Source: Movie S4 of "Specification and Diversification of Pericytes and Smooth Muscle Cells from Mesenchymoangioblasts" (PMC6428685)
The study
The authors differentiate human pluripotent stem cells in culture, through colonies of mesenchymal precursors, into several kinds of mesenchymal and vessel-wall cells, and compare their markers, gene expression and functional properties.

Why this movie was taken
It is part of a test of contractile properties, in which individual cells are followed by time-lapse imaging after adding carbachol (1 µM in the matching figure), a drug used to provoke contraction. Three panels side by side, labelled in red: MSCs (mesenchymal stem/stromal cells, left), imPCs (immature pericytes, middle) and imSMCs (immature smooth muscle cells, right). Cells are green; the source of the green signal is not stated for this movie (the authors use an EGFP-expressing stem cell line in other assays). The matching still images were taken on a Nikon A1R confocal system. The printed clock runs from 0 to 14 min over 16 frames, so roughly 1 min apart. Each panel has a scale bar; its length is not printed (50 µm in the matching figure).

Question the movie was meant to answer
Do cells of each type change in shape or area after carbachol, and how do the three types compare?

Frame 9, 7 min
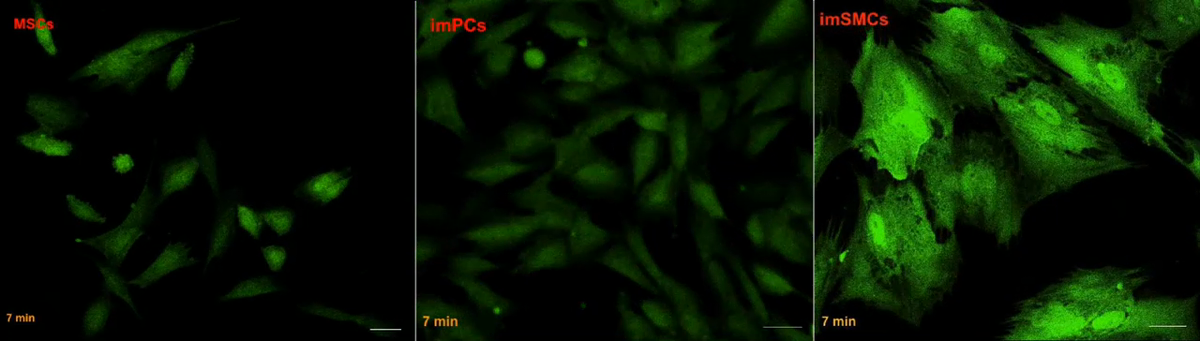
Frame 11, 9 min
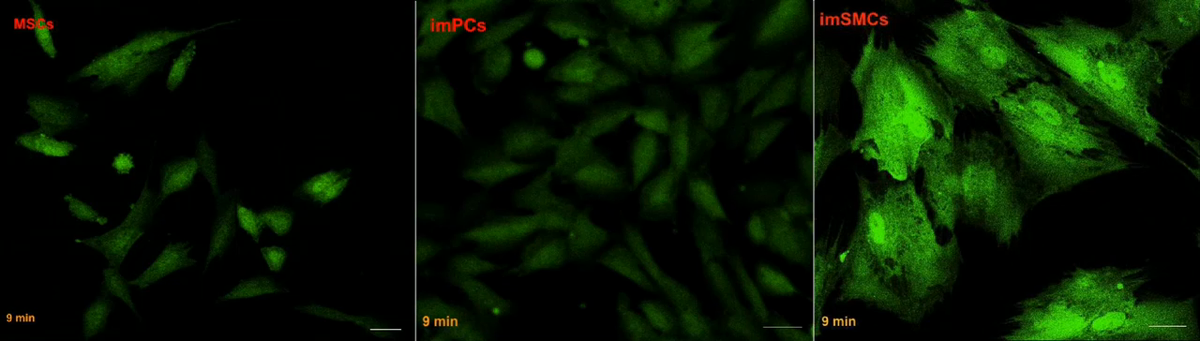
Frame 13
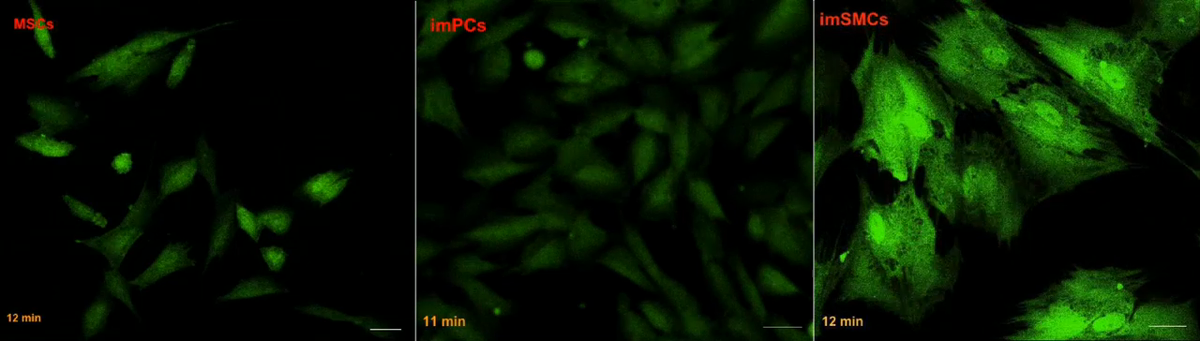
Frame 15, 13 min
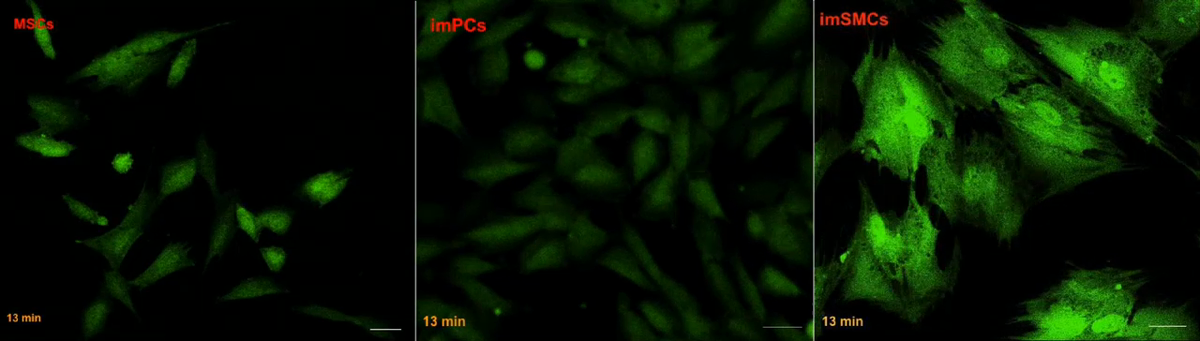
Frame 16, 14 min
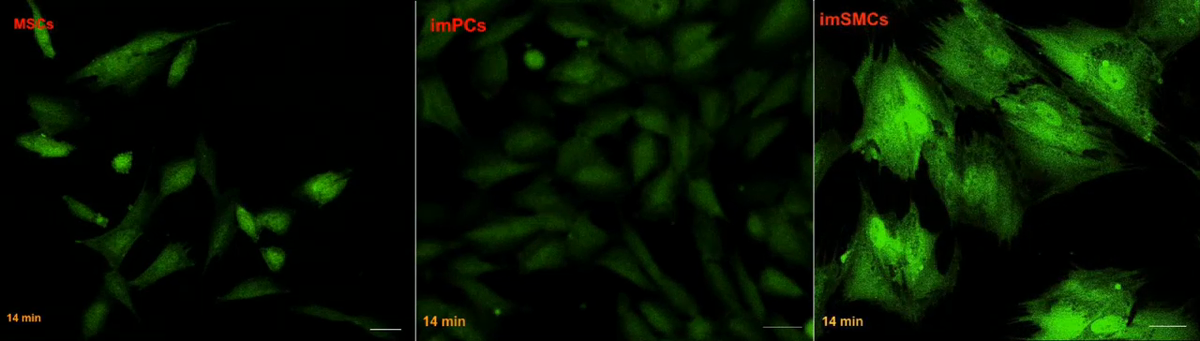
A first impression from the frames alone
Late, abrupt separation of two immature smooth muscle cells, with the bridge drawn down to a thread. Seen: the shared border holds for most of the movie. From about frame 12 a rounded bay opens, the lower cell's upper sheet recoils toward its nucleus leaving a pointed horn, and the bridge thins to a thread by frame 16. Both nuclei stay nearly still. Established: muscarinic calcium signals normally rise within seconds, so failure about 10 min later is not simple receptor timing. Inference: tension rises slowly or adhesions weaken cumulatively, and each lost adhesion overloads the next. This would be fracture-like peeling set by the weakest junction rather than whole-cell shortening.

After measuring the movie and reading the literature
Two muscle cells part late after carbachol
In one pair of young smooth muscle cells given a contraction-provoking drug, gaps already present at their border widened slowly, then joined within about four frames as the last bridge gave way and the two cells sprang apart.

First, what cannot be tested: this is one event, without a vehicle or unlit control and without adhesion, calcium or force signals. Whether carbachol caused it is unknown.

Smooth muscle cells grown side by side pull on the dish and on each other. The reader noticed one pair parting late and suddenly. That is real. Of eight borders and margins measured, only this one jumps in the last frames: dark area rose by 924, 774, 318 and 1215 pixels per interval after never exceeding 98 up to frame 10. Scaling to panel brightness left the jump in place. A dim sheet fell from 10% to 1% of cell-body brightness in one frame. The bridge was a thread by frame 14 and gone, or too dim to display, by frame 16.

Two details change the story. The border was never intact: a slit and a small hole were there from the start, and the gaps widened from about frame 5. And the nuclei do move: in six of six tracking settings the lower one shifts 5-7 pixels away from the break and the upper one 2 pixels the other way, while none of five other nuclei moves more than 1 pixel vertically. That looks like release of a stretched connection.

My inference is that slow withdrawal loaded weak spots until the last attachments failed. Some measurements limit this. An apparent early contraction of the whole panel was dimming: scaled coverage is unchanged to frame 4, then falls from 0.680 to 0.640 by frame 12. The lower cell's bottom margin advanced rather than withdrew in that period. So a spontaneously moving cell, or one stressed by continuous imaging, remains possible. Focus loss is unlikely, because the cells stay sharp.

The reader's 'fracture-like peeling' is a fair picture but untested, and setting it against cell shortening is not justified.

The paper reports contraction and plots end-point area. Figure 5A appears to show another imSMC withdrawn from its neighbour, and one imPC also looks drawn in. The time course and break are not described in the passages read. Methods print 1 mM carbachol, the figure 1 uM.

The nearest paper opened shows tension-driven junction failure with bridges and spreading gaps in endothelium. What remains new is one example in another cell type. Its use is a caution: in crowded cultures, area change may partly read attachment strength. A vehicle movie at the same density and light dose is the needed test.

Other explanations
1. Light stress or local damage to the lower cell. For: EGFP cells imaged continuously for 15 min; the imPC panel mean falls 52 to 15, bleaching or a gain change; the lower cell turns bright and granular at frame 16. Against: only 1 of 8 borders jumps; MSC coverage does not fall, though exposures may differ. Needs an unlit control; cannot be run. About 0.25.
2. Spontaneous motility or edge release. For: no vehicle movie; the lower cell's opposite margin advances early, as in a moving cell. Against: most other margins withdraw too. Needs vehicle; cannot be run. About 0.25.
3. Focus shift or clipping hiding the sheet. Tested: sharpness holds, tenfold drop in one frame, opposed nuclear recoil. No z-stack. About 0.05.
4. Drift or splicing. Tested: smooth panel shift; five other nuclei nearly still vertically. About 0.02.
5. Dewetting-like hole growth in a thin sheet. For: round holes that enlarge and merge. Against: they lie at a cell border, and such tunnels are linked to actomyosin relaxation. About 0.1 as main mechanism.

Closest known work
NEAREST: PMC9675837 (opened in part), endothelial cells plus model. Excess RhoA/actomyosin tension breaks cadherin junctions; ruptured zones keep intercellular bridges; thrombin gives large gaps along several cells. Same: tension, bridges, gap spread. Left as new: only the cell type and drug, plus the timing and recoil of one event. The paper measured cadherin and myosin; this movie does not.
Others:
- PMC6125323 (opened in part): histamine or thrombin raises junction tension via Ca2+/RhoA/ROCK, gaps at 3-5 min; endothelium.
- PMC6449838 (opened in part): hiPSC vascular SMC area contraction to endothelin with medium-only controls near zero change; no neighbour separation in the passages read.
- PMC4351978 (opened in part): angiotensin II raises SMC stiffness and collagen adhesion over 30 min; slow change fits, but rising adhesion speaks against simple adhesion weakening.
- PMC5490010 (opened in part): round tunnels after actomyosin relaxation; opposite contractile state.
- PMC6497229 (abstract opening only): endothelial gaps favour three-cell vertices.
- PMC8718804 (abstract opening only): blue light alters cell motility.

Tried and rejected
- Claim that the whole panel contracts from frames 2-3: withdrawn; the early coverage fall vanishes after brightness scaling.
- Claim that all margins withdraw: withdrawn; 1 of 8 advances and 1 changes little.
- Early growth of the right-hand gap at fixed threshold: partly dimming; scaled growth of the focal box starts about frame 5.
- Panel-wide late event: rejected. Focus loss: rejected by sharpness.
- imPC gap comparison: unusable, panel dims more than threefold.
- Recoil curve fit: not run; about four frames and an irregular clock.
- Vehicle, atropine, ROCK-inhibitor, z-stack and force tests: cannot be run from these files.
- Searches found no matching smooth muscle report within ten searches of open literature.

